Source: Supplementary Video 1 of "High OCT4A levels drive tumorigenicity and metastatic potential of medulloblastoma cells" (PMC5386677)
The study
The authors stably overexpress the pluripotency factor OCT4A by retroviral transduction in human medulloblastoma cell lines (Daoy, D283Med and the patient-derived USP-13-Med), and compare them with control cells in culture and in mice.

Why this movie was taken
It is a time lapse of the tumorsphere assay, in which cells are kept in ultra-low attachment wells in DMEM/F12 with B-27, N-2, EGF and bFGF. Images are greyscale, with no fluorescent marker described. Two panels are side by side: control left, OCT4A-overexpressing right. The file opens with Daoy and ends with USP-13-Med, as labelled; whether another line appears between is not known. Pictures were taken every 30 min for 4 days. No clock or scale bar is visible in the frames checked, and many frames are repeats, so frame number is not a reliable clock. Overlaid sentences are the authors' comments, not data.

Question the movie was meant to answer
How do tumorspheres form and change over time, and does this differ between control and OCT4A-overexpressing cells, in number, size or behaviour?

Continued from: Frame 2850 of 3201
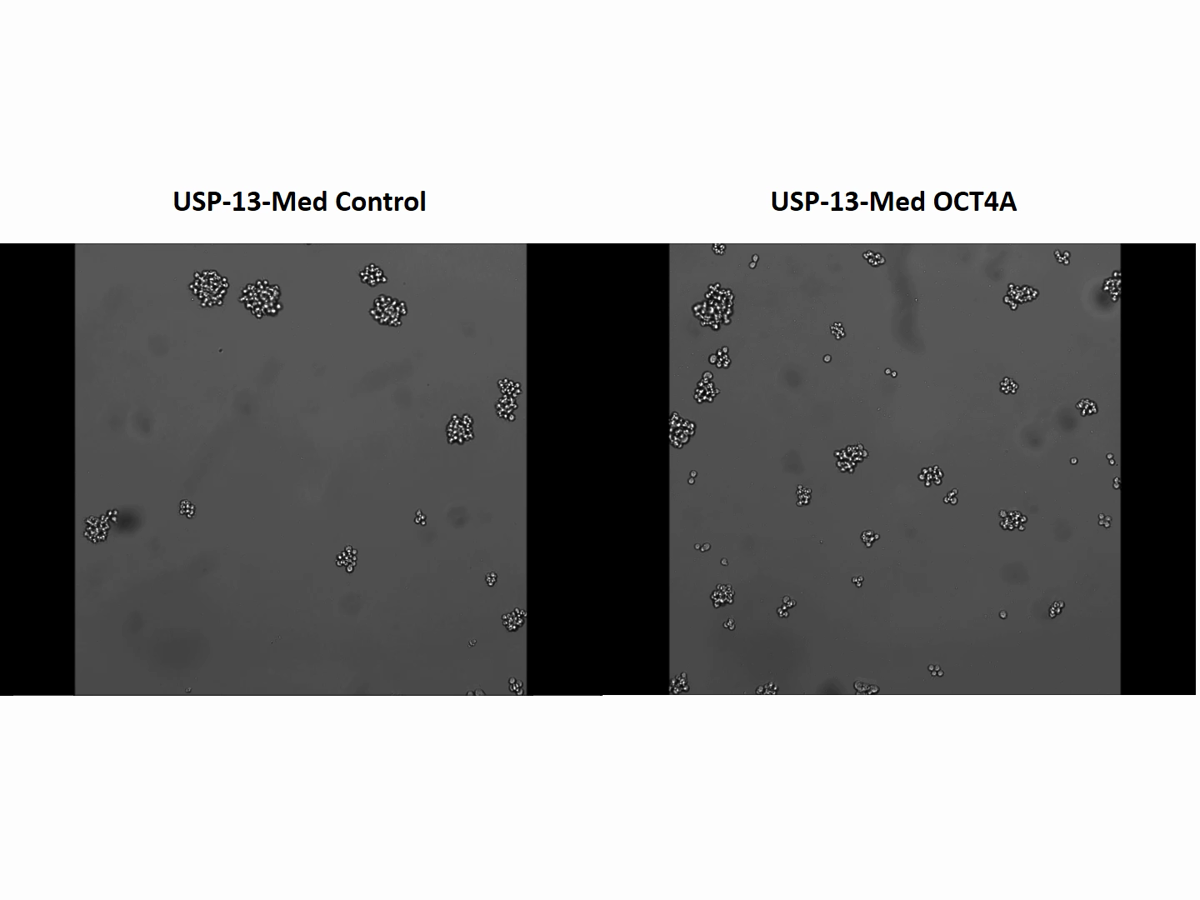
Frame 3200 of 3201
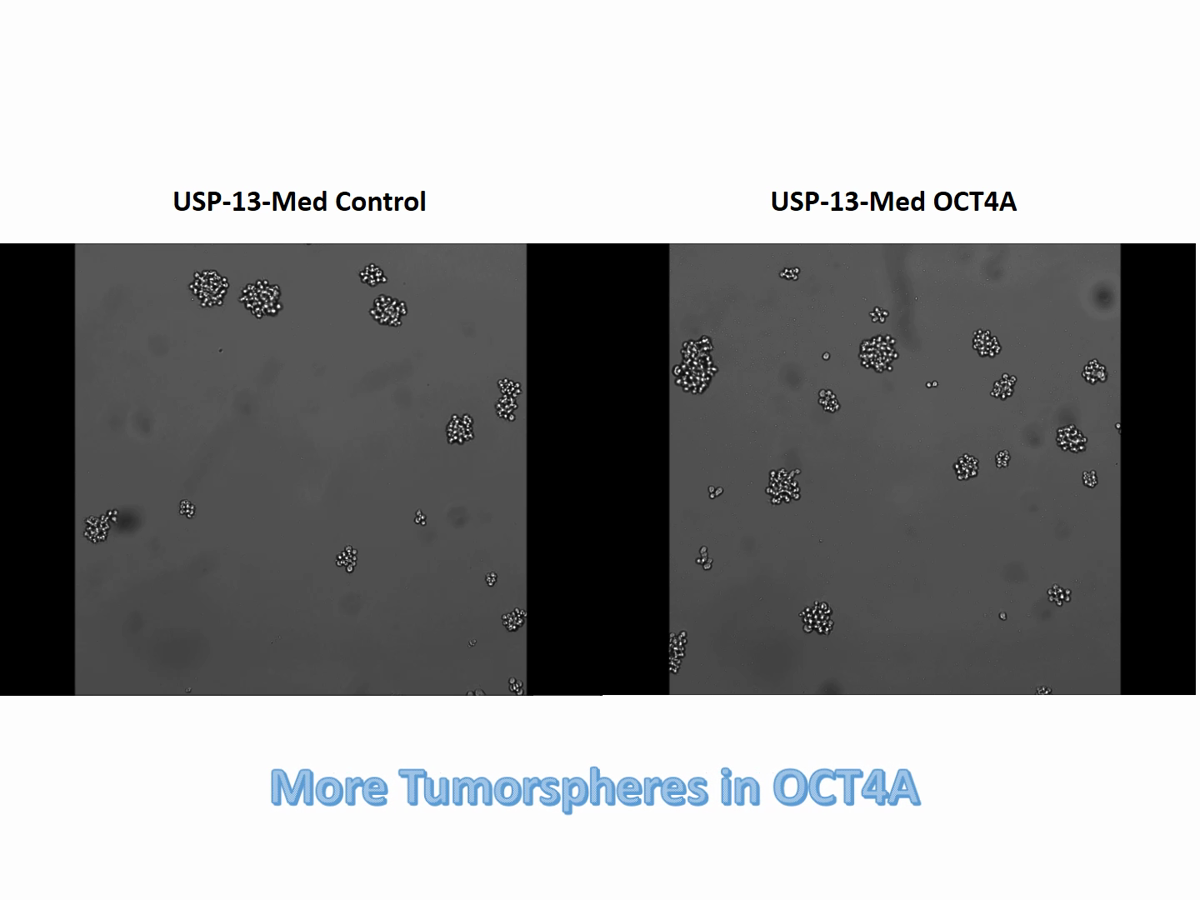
The OCT4A USP-13-Med cells finish the assay by merging into larger tumorspheres. The central group gains a small tail of cells, then draws it in and rounds up. Two clusters entering from the lower edge give way to one ragged, elongated body, which contracts into a compact sphere, and two groups at the side margin touch and become one large, lobed mass. Adhesion probably joins each pair before cortical tension rounds it. These mergers explain much of the size gain without division, though they do not exclude it.

The largest earlier body drifts out past the upper margin while others enter below, so counts reflect traffic as well as growth. The view then holds still.

The OCT4A clusters now match or exceed the held controls in size, revising my earlier impression that most were smaller. They are also moderately more numerous, about a dozen sizeable clusters against nine, consistent with "More Tumorspheres in OCT4A". Both panels end on their fiftieth distinct image, so their ages probably match. Yet the OCT4A field shows only about a quarter more cells than the control, no larger an excess than the roughly 40% it started with. The denser start could therefore explain this difference without enhanced survival or proliferation, unlike Daoy, where the fields began about equal.

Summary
Medulloblastoma cells denied a surface to grip build tumorspheres by dividing, sticking together and fusing; adhesion probably joins clusters and cortical tension then rounds them. Each condition is shown as 50 distinct images with held frames between, so frame numbers are no clock but the four series can be compared step by step if they were sampled alike. Daoy controls began as singles, pairs and chains (frame 1), lost nearly half their visible cells in one step (by 120), formed tight spheres (by 533), and two large spheres merged through a notched doublet (697–771). A few control cells ballooned and one broke up (625–673), probably dying. Daoy OCT4A cells tightened their chains from about 785, formed some ten rounded groups by 1198 and fused further by 1527. USP-13-Med restarted the assay at 1534. Its controls formed grape-like clusters by 2066 and merged into rounder spheres by 2381; OCT4A cells followed the same course from 2444 to 3200. Division was visible in all four series as isolated single cells becoming touching pairs, and clusters also crossed the margins.

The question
The movie answers partly. It shows clearly how spheres form: division, aggregation and fusion in both lines and both conditions. OCT4A fields end with more spheres: about eight against two clear spheres plus small clusters in Daoy (1527), and about a dozen sizeable clusters against nine in USP-13-Med (3200). In Daoy the fields began alike, at about 150 visible cells each, and ended at about 200 against 60. In USP-13-Med the OCT4A field began with about 40% more cells and ended with only about a quarter more, so its excess does not exceed the head start. I saw no behaviour unique to OCT4A, and single-cell divisions were too few to compare rates firmly. Whether OCT4A causes the Daoy difference is unresolved, because there is one drifting field per condition and the control lost more cells at its first step.

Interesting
First, merging makes sphere number a poor count of founder cells. I am confident of this: fusions pass through visible contact, and the Daoy groups labelled "Expansion" had just formed by joining (271, 871). In breast tumour cells, two-colour mixing gave only 32% single-coloured spheres in low-attachment wells (PMC7865010). The same mixing here, plus single-cell wells, would separate aggregation from self-renewal.

Second, chains fold and doublets lose their notch (697–715, 1153–1198, 2809–2821), as if the tissue flowed like a viscous liquid. This probably reflects adhesion plus actomyosin tension, with moderate confidence; in other spheroids fusion speed did not follow surface tension alone (PMC7387529). Blocking cadherins or myosin II while measuring rounding time would test it, and would show whether OCT4A alters it.

Third, USP-13-Med spheres keep individually distinct cells, whereas Daoy controls look more tightly packed (771 against 3200). Both views are the fiftieth image of their series and the largest bodies are of similar size, so weaker adhesion or tension in USP-13-Med is possible, but focus and sphere thickness could also explain it and confidence is low. Three-dimensional imaging and cadherin staining of size-matched spheres would test it.

